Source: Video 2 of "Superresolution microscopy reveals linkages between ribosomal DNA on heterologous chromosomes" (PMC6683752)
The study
The authors use superresolution and live microscopy of cultured human cells to examine how ribosomal DNA (rDNA) on different chromosomes is organised, and how it behaves as cells divide.

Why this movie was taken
It tests the role of type II topoisomerases in mitosis. The cells are hTERT-immortalised human RPE1 stably expressing eGFP-UBF, a transcription factor that binds rDNA and is used here as a live rDNA marker. The topoisomerase II inhibitor ICRF-193 was added shortly before imaging began (10 µM in the video legend and Methods; the related figure legend says 5 µM). Left panel: eGFP-UBF alone in grey, magnified 1.5× relative to the right. Right panel: eGFP-UBF in green over phase contrast. Spinning disk confocal, one time point every 30 s; the printed clock, in minutes after imaging began, runs from 0 to 106 min. The video legend says single-plane images; the figure legend describes fluorescence as maximum-intensity projections. Scale bars 10 µm. An untreated cell is shown in a separate movie.

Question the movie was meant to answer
How do the UBF-marked rDNA and the chromosomes behave when a cell goes through mitosis with topoisomerase II inhibited?

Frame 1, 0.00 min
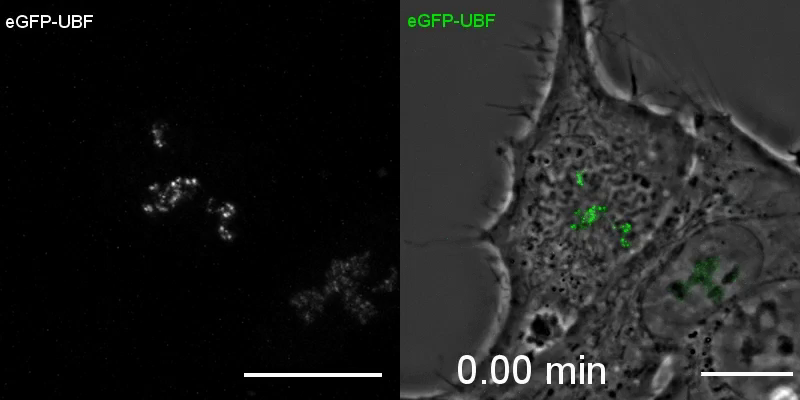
This cell is entering mitosis, probably in late prophase or prometaphase. Its chromosomes have condensed into phase-dark threads across the cell centre, and I can make out neither nucleoli nor a clear nuclear boundary, although the cell is still flat and spread. The interphase neighbour still has a sharply outlined nucleus, and its UBF is spread more dimly through and around dark nucleoli.

Human rDNA lies on the short arms of the five acrocentric chromosome pairs, where active arrays from several chromosomes gather to build shared nucleoli. At mitotic entry, RNA polymerase I transcription normally shuts down and nucleoli disassemble, but UBF stays on the active rDNA arrays. That fits the compact, bright UBF beads here. They form about three groups, fewer than the nine active arrays usually found in RPE1 cells, where one chromosome 22 lacks rDNA [PMC7229746]. Several chromosomes' rDNA therefore probably still lies together as it did in nucleoli. Proximity alone does not show that they are physically linked.

Topoisomerase II passes one DNA duplex through another, helping to shape chromosomes and removing the intertwines that hold sister chromatids together. ICRF-193 traps the enzyme as a closed clamp. With the drug added this late, the experiment asks whether rDNA on sisters, and on different chromosomes, can come apart without strand passage. No drug effect can be judged yet.

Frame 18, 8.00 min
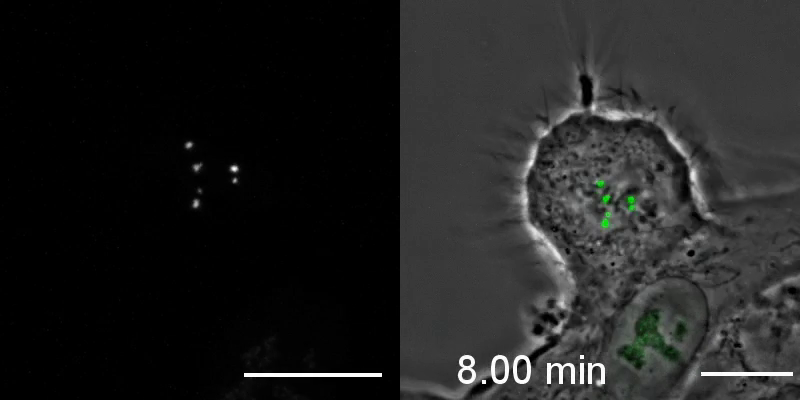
The cell has moved into prometaphase, and its rDNA has compacted. In the first 2.5 to 3.5 min the beaded UBF strings drew together into a few dense foci, about six now. This probably reflects condensin folding each array after polymerase I shut down, so the drug added this late did not prevent this step. It doesn't show that topoisomerase II is dispensable, because the chromosomes had already condensed substantially. This timing makes late prophase the better reading of the first frame.

The foci then changed neighbours and gathered toward the cell centre, while the chromosomes became shorter, rod-like and partly radial, as if spindle microtubules were capturing and moving them. With fewer foci than the nine active arrays usual in RPE1 cells, some may hold rDNA from more than one chromosome, but weak or out-of-focus arrays could also be missing.

Rounding came mainly after 5 min: the cell pulled in its long process and left retraction fibres, consistent with adhesion loss and cortical actomyosin tension. The neighbour stays in interphase. No segregation has begun, so linkage remains untested.

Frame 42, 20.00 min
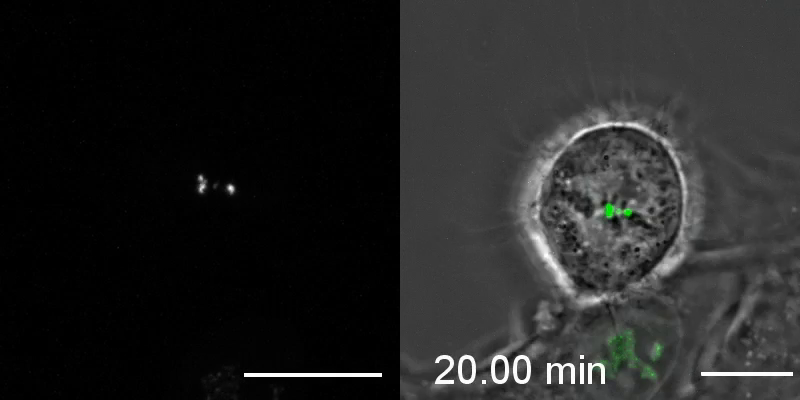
The cell is bringing its chromosomes into alignment, so congression is proceeding despite the drug. The UBF foci spanned over 4 µm along the probable spindle axis at 8 min and about 1 µm at 20 min, but their spread across that axis shrank much less. They now sit along a band of phase-dark chromosomes, probably a metaphase plate seen edge-on. Most of this came after 14 min, when the outlying focus joined the others. Kinetochore microtubules and motors probably drive it, since moving whole sister pairs does not require untangling sisters.

About eight foci were visible near 16 min, so some earlier ones probably held more than one array or sister copy, although arrays entering focus would look similar. By 20 min they overlap in two clusters with a weak focus between. Crowding on the plate explains this without new linkage.

The cell has finished rounding, drawing in its tail and leaving retraction fibres over the neighbour. Sisters have not visibly separated, so the critical test still lies ahead.

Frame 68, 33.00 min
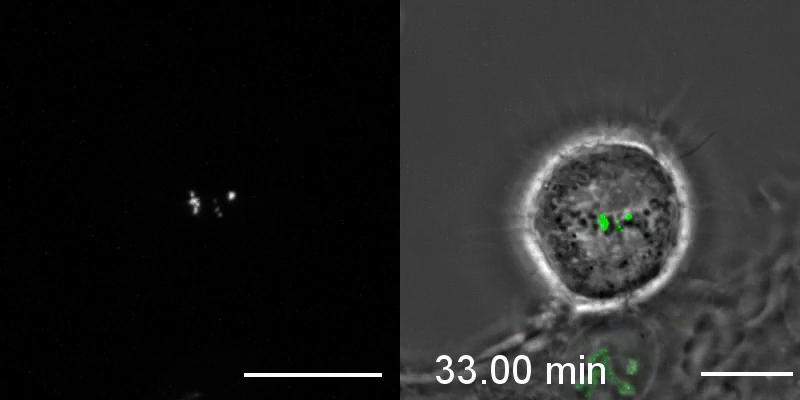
The cell is holding in metaphase. For 13 min its UBF foci stay within the phase-dark chromosome band, with paler regions on either side that probably mark the spindle halves, emptied of granules. The foci are not still: they shift, merge and resolve within two side-by-side clusters, with weaker foci between them. By 33 min they spread about 1.5 µm along the spindle axis, slightly more than at 20 min, but the spread came and went, so this is not anaphase. Kinetochore pulling and chromosome oscillation probably jostle the short arms, though focal shifts could also change which foci resolve.

The repeated splitting of clusters suggests that some foci were merely crowded together, without ruling out DNA links. This hold is not yet a delay: the untreated cell in the same study kept its rDNA on the plate for about 16 min before anaphase. In HeLa cells, a related inhibitor, ICRF-187, lengthens metaphase on average but with wide variation [PMC7231051], so one cell could not settle this in any case. Sister arms remain untested, because cohesin presumably still holds them alongside any intertwines.

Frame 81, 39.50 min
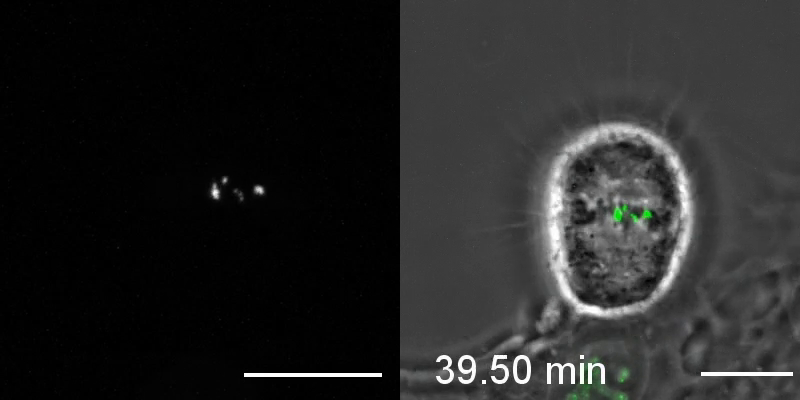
The cell is changing shape along the spindle axis while its rDNA stays at the metaphase plate. This may be the first sign of mitotic exit. After about 36.5 min, and faster from 37.5 min, the cell narrows across the spindle from roughly 16 to 12.5 µm, while its length grows only slightly. In other cells, anaphase elongation begins when Cdk1 activity falls and actomyosin contracts around the equator while the poles relax. That programme is probably starting here, though a late metaphase shape change remains possible without a cyclin or securin reporter.

The UBF foci still spread only about 1.6 µm along the spindle axis, as at 33 min, and the phase-dark chromosomes remain one band with no clear gap. The left and right groups resolve into smaller foci that rearrange, but no paired sets move poleward. In the untreated cell of the same study, sister rDNA sets parted while the cell outline had barely changed, and lay nearly 6 µm apart 2 min later. If anaphase has been triggered here, segregation is therefore already failing. Cohesin cleavage would then leave unresolved DNA intertwines as the likely tether, and the next minutes decide this.

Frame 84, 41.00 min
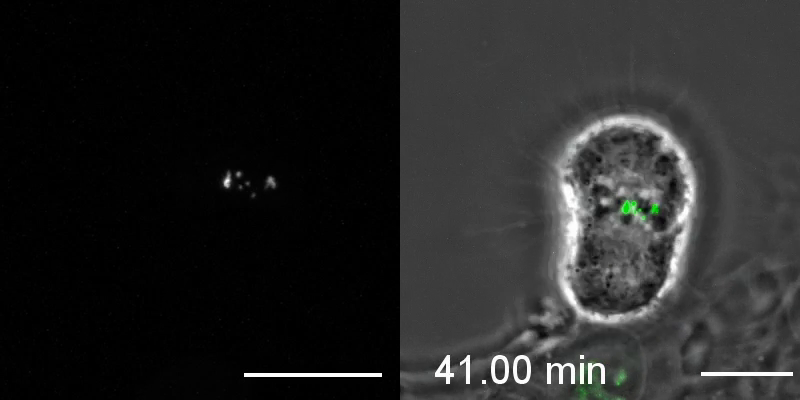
The cell has begun cytokinesis while its rDNA remains together, so the shape change at 39.5 min now looks like mitotic exit rather than late metaphase. One flank indents by 40.5 min and the opposite flank by 41 min, close to the plate. Furrowing normally follows Cdk1 inactivation, when RhoA drives an equatorial actomyosin ring. The APC/C has therefore probably fired, and separase has probably cleaved cohesin, though neither is reported here.

In the untreated cell of the same study, the two rDNA sets were about 9 to 10 µm apart when a furrow first showed. Here the UBF foci span only about 1.8 µm along the spindle axis, barely more than before. Near the first-indented flank, however, the phase-dark band splits into two patches about 2 µm apart with a pale spot between, and no UBF lies in either. Chromosome arms without rDNA may be parting slightly there, although granules could look similar, and no gap crosses the whole plate. Unresolved DNA intertwines are now the leading explanation, though incomplete cohesin removal could also hold sisters. The brightest focus is drawn out along the spindle axis and the one farthest from it has become forked, possibly early stretching of tethered rDNA, but this is within the earlier rearrangements.

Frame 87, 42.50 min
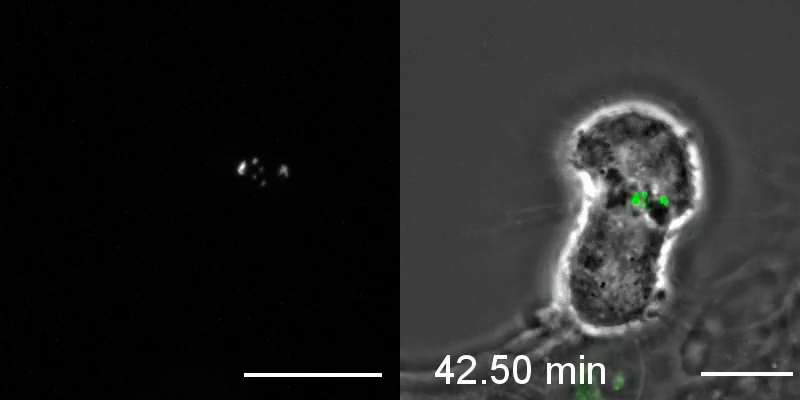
The cell keeps elongating and furrowing around rDNA that has not parted. In 1.5 min it lengthens from about 22.5 to 26 µm, and its waist narrows from roughly 13 to 9.5 µm. The furrow deepens obliquely, with its two sides offset along the spindle axis, perhaps because of uneven cortical tension or a tilted plate. Equatorial actomyosin is probably driving this, so cytokinesis proceeds without waiting for sister separation.

The UBF foci keep nearly the same arrangement and shift together by about 1.4 µm as the cell moves, spanning only 1.6 to 1.8 µm along the spindle axis. Such coherent motion fits a chromosome mass that is still connected, though DNA links themselves are not visible. The brightest focus has become compact again, so its earlier elongation was not lasting stretch.

The two dark patches near the first-indented flank stay about 2.5 µm apart, but the tissue between them is less pale and the rest of the mass remains joined. Any arm separation there has stalled rather than spread. The mass now lies at the furrow, with one flank's indentation just beyond it, so the chromosomes could end up in one daughter or be trapped at the cleavage site.

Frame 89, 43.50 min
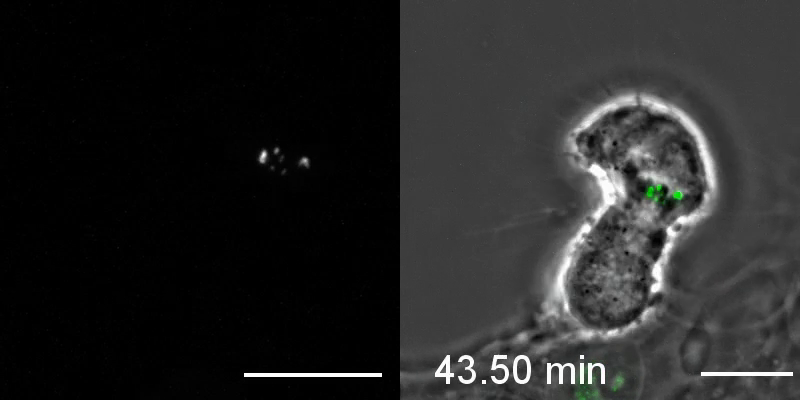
The cell is closing its furrow, and the chromosomes are shifting as a unit toward one future daughter. The waist narrows from about 9 to 6.5 µm while cell length barely changes, so constriction now outpaces elongation. One flank folds in more deeply than the other and the cell bends, as expected if actomyosin contraction is stronger on that side.

The UBF foci move together by about 1.6 µm at a steady pace, yet keep their order and span only about 1.6 µm along the spindle axis. No paired sets separate. The dark patches that had parted slightly beside the deeper furrow come closer and nearly rejoin the main mass, so that local separation was not sustained. Part of the shift is the whole lobe swinging sideways, so it need not mean stronger pulling by one pole. Most of the phase-dark mass now sits just to one side of the furrow, favouring the one-daughter outcome, though material near the neck could still be caught.

Small blebs at both ends appear and withdraw within a minute, probably relieving pressure from the contracting cortex.

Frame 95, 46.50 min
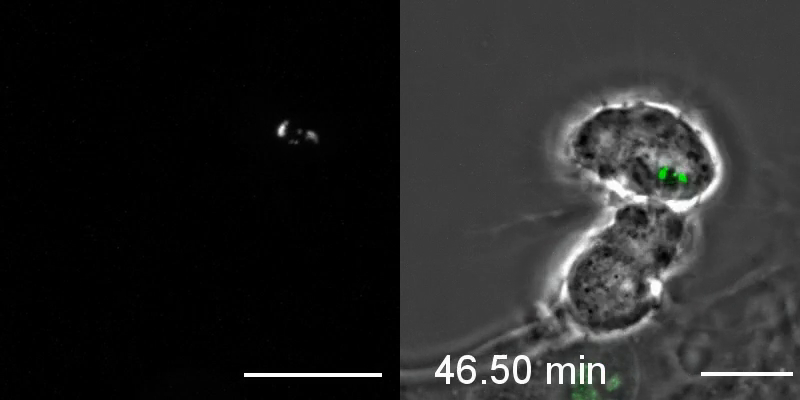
The cell has nearly completed furrow ingression, and all its visible rDNA lies in one daughter. The neck narrows from about 6.5 µm to a thin contact by roughly 46 min. A pale, granule-poor streak crosses the closing neck at 44 min, probably midzone microtubules being gathered by the contractile ring. Phase contrast cannot show whether the daughters have separated; in other cells, abscission comes much later.

The UBF foci travel about 2 µm as a group, but the neck moves with them and they stay about 3 µm from it. They are therefore carried by the daughter, not pulled away from the cleavage site, and no focus enters the other daughter. Cytokinesis went ahead without rDNA segregation, while chromatin close to the neck could still be trapped. Phase-dark patches near the neck in the UBF-free daughter could be cytoplasm or chromosomes without rDNA, so I cannot say it received no DNA.

The foci also draw closer, from about 3 to 2.2 µm across, forming two curved clusters with weak spots between. Mitotic-exit compaction could explain this, but tilting of the chromosome mass is equally plausible.

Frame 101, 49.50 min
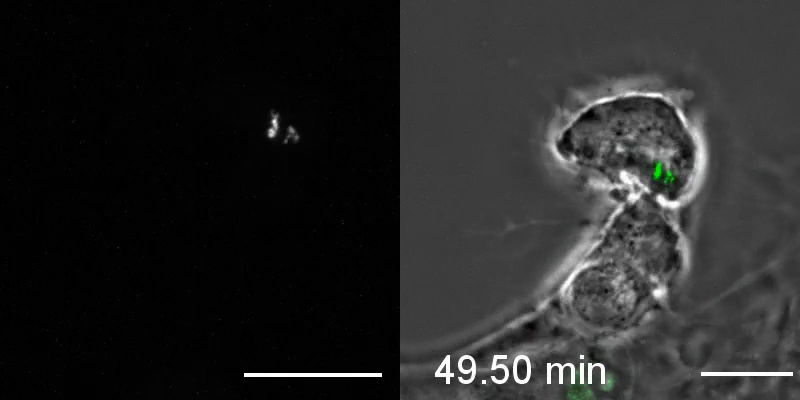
Both daughters are starting to respread, so the mitotic exit programme is continuing although the rDNA was never divided. From about 48 min, the UBF-containing daughter flattens into an angular outline, with thin, ruffling margins and a pointed corner, and its sister tapers toward the neck. This probably reflects relaxing cortical tension and new adhesions as mitotic kinase activity falls. The neck is pinched to a narrow contact, with small blebs beside it, but abscission still cannot be judged.

All visible rDNA stays in the same daughter, close to the neck. Its two clusters approach from roughly 2 to 1.4 µm, centre to centre, while the brighter one lengthens slightly along the division axis and the other resolves into small foci. The chromosome mass is probably turning or compacting. No focus moves poleward, so this is not late segregation.

The dark patches in the UBF-free daughter largely fade by 49.5 min. That favours cytoplasm over condensed chromosomes, though decondensing or defocused chromatin remains possible.

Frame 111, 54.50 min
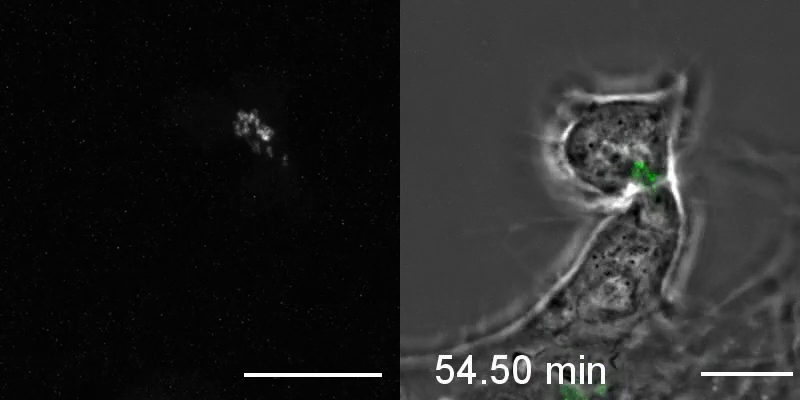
The daughters are widening their contact again on one side, and the undivided rDNA is loosening beside it. From about 52 min, the flank indentation near the rDNA gives way to a nearly straight shared edge, while the opposite notch persists. The cleavage furrow may be partly regressing, perhaps because trapped chromatin obstructs it, but flattening and respreading over a still-closed neck could look similar. Both cells continue to spread.

The two UBF clusters merge into a looser patch of many small, dimmer foci, about 4 µm long by 54.5 min, up from roughly 2.5 µm. Falling Cdk1 activity is probably allowing the arrays to decondense and polymerase I to restart, although transcription is not reported and focus could contribute to the dimming.

From 51 min, a weak trail of foci extends into the neck region, the first direct sign that some rDNA may be caught there. Tethered chromatin under tension would explain the trail, but decondensation could also spread it. No matched sister set forms.

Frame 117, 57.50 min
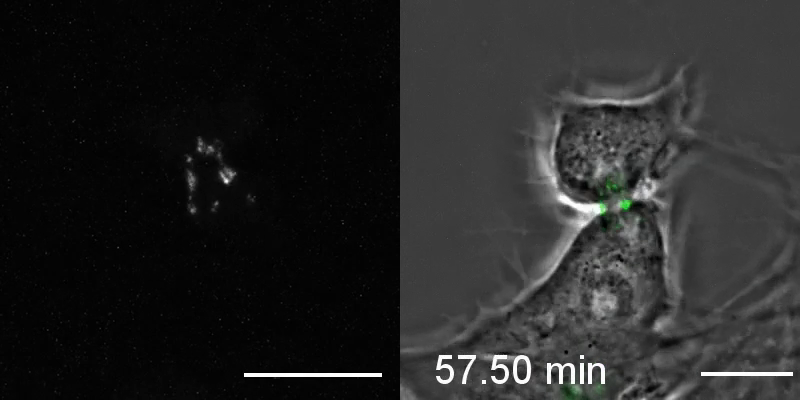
The undivided rDNA is now spreading across the division site, so it no longer lies in one daughter only. Weak UBF foci lie about 2 µm into the previously UBF-free daughter, two brighter ones sit at the edges of the neck, and the rest stay in the original daughter. This supports trapping.

From about 55 min the compact patch progressively opens into a beaded horseshoe, roughly 5 µm long and over 4 µm wide, with one arm strung out toward the neck. The array follows as the neck itself shifts about 4 µm, suggesting that chromatin is held there. Respreading daughters may be stretching linked, decondensing chromatin, although a reforming nucleus could also arrange rDNA around a hollow centre. The unequal foci on the two sides are not matched sister sets, so this does not look like late anaphase.

The flank that had straightened indents again and blebs, so continued furrow regression there looks less likely. The pale neck still measures 3 to 4 µm, so the furrow may remain open around the chromatin.

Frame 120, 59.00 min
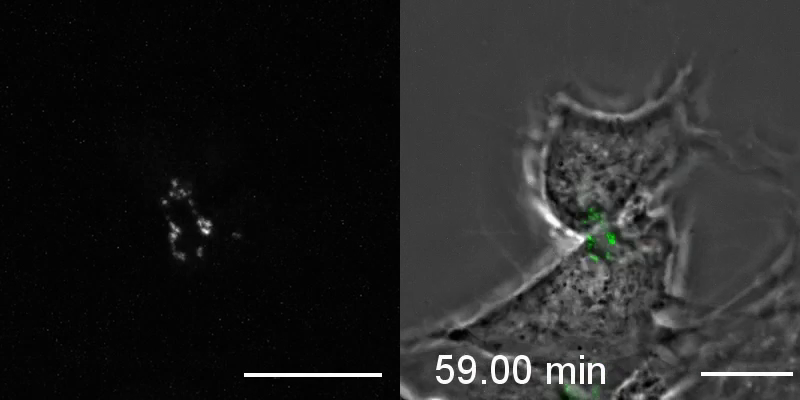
The chromatin is still caught in the division site and is carried along with it. Over 90 s the neck and the UBF array shift together by about 4 µm toward the daughter that earlier lacked UBF, slowing as they go. The array keeps its roughly 5 to 6 µm open loop, with foci on both sides of the neck and a weak outlier following. Its shape barely changes, so the chromosomes are probably moving passively as the daughters respread, not being pulled apart by a spindle. This strengthens the trapping reading, though nearby reforming chromatin could also drift with the cytoplasm.

The shift comes as one daughter lengthens from roughly 11 to 13 µm and the other flattens. The neck shows no clear narrowing and stays near 4 µm, consistent with a furrow that cannot close around undivided DNA, although no midbody or membrane marker confirms this.

The UBF foci surround a smooth, granule-poor area spanning the neck, perhaps decondensing chromatin or a forming nucleus. No matched sister sets emerge.

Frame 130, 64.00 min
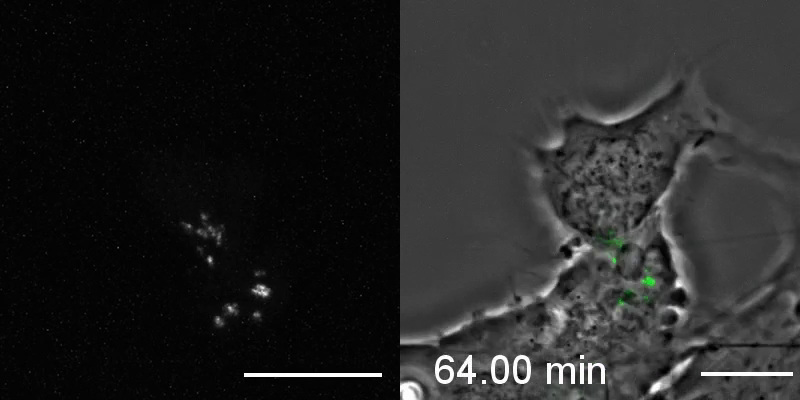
The caught chromatin is being drawn out between the neck and the broader daughter while a nucleus probably reforms in the other. The UBF array lengthens steadily, from about 6 µm at 59 min to nearly 9 µm now, as its open loop breaks into a dim, many-beaded group at the neck, a few brighter foci inside the broader daughter and one elongated focus between them. The spindle has presumably disassembled, so respreading and vigorous cortical blebbing probably pull on linked chromatin. The groups are unequal and not matched, which argues against delayed sister separation, although decondensation or nuclear remodelling could also rearrange the rDNA.

From about 60 min a large rounded outline shows in the narrower daughter, with the dim UBF group at its neck-facing edge. It is probably a reforming nucleus, so much of the chromatin may have stayed in that daughter while some rDNA was drawn out. Smaller dark-rimmed bodies appear beside the other UBF foci; they could be nuclear lobes, vacuoles or folded blebs.

From about 62.5 min the notch on the blebbing flank shallows, and the contact widens from roughly 4 to 8 µm while the other notch persists. Furrow regression is again plausible, but an earlier widening reversed and overlapping daughters could look alike.

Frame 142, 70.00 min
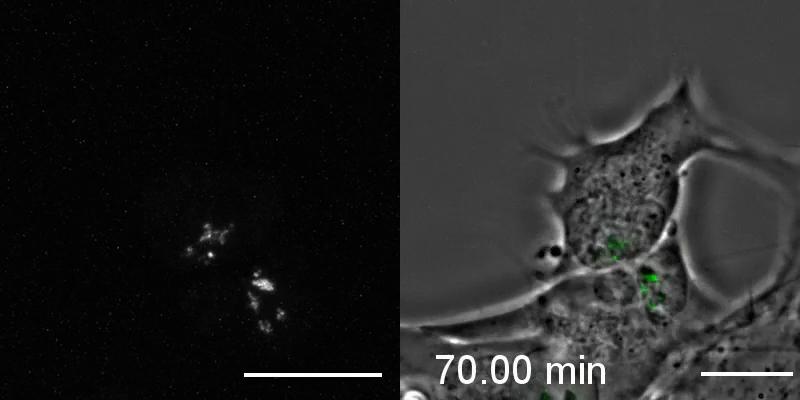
The undivided genome is probably being enclosed in separate nuclear lobes, split unequally between the daughters. From 64 to 67 min, the scattered UBF foci in the broader daughter gather into the smooth, oval, dark-rimmed body beside the neck, now about 5 by 8 µm. Foci inside it favour a nuclear lobe over a vacuole or folded bleb. A smaller round body next to it has no UBF and could be a micronucleus or UBF-free lobe.

The other UBF group, dimmer and still beaded, holds roughly 40% of the displayed UBF signal. It moves inside the edge of the large rounded outline in the narrower daughter, which strengthens the reading of that outline as a nucleus. A phase-bright boundary extends across the contact, almost continuous by 69 min, and the last focus near it ends on the narrower daughter's side. This argues against furrow regression, though overlapping cell edges could look similar.

The groups stop separating at about 65.5 min and then stay about 6 µm apart. Chromatin may have broken or may still cross as a thin, UBF-free bridge. This looks like late, mechanical partition, not restored sister segregation.

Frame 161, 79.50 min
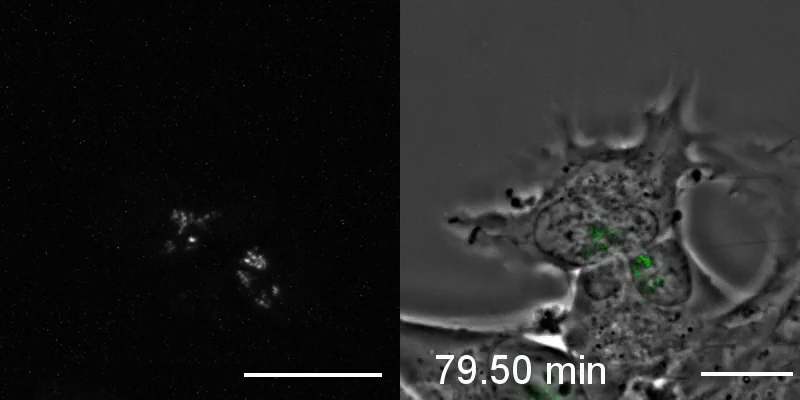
The daughters are now in early interphase, with unequally partitioned chromatin settling into separate nuclei. In the narrower daughter, the faint outline seen at 70 min sharpens, mainly by 76.5 min, into an oval nucleus that widens from about 11 to 13 µm. Nuclear import and chromatin decondensation probably swell it, while cell spreading flattens it. Its dim UBF beads now lie clearly inside, confirming the second nucleus. The broader daughter keeps a much smaller UBF-containing nucleus and a separate, UBF-free body about 4 µm across, which persists and is probably a micronucleus or nuclear lobe.

The two UBF groups turn relative to each other but remain about 6 µm apart, and both nuclei stay pressed against the daughters' boundary. A fine chromatin bridge could hold them there, but none is visible and simple crowding would also explain it. Darker patches beside UBF in the smaller nucleus may be early nucleoli, though polymerase I activity is not reported.

The broader daughter draws in its flank, and the boundary persists, further weakening the furrow-regression reading.

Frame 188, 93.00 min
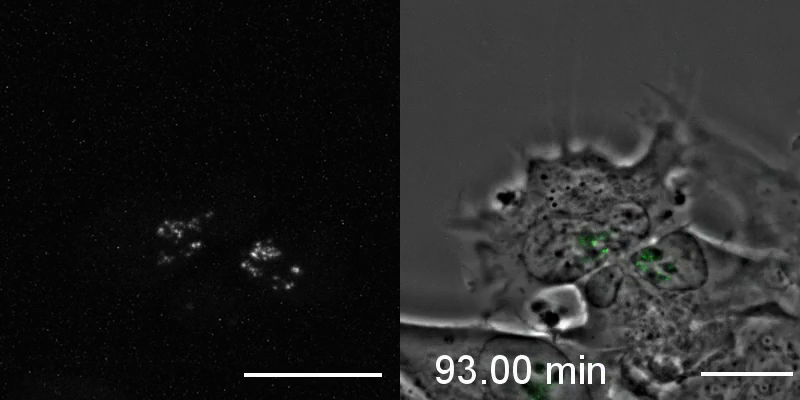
The daughters are rebuilding nucleoli around their unequally divided rDNA. In the smaller nucleus, the dark patches noted at 79.5 min become larger and sharper, and by 93 min UBF foci sit on and beside several of them. This strengthens the early-nucleolus reading and probably means that polymerase I has restarted, since rRNA synthesis drives nucleolar assembly. Topoisomerase II inhibition evidently does not block this step, although nascent rRNA is not reported. In the larger nucleus, the single bright focus fades as several similar beads resolve, consistent with array decondensation or a focus change.

Nuclear shape remains abnormal. The larger nucleus shows a distinct rounded lobe at one end, and the UBF-free body becomes pear-shaped, tapering toward the daughters' boundary. A chromatin tether could pull it that way, but crowding would also explain this, and no bridge is visible.

The boundary straightens into an almost continuous line, mainly from 88 min, so furrow regression looks still less likely. The UBF groups lie 6 to 7 µm apart, while spreading cell margins enclose and shrink the gap beside them.

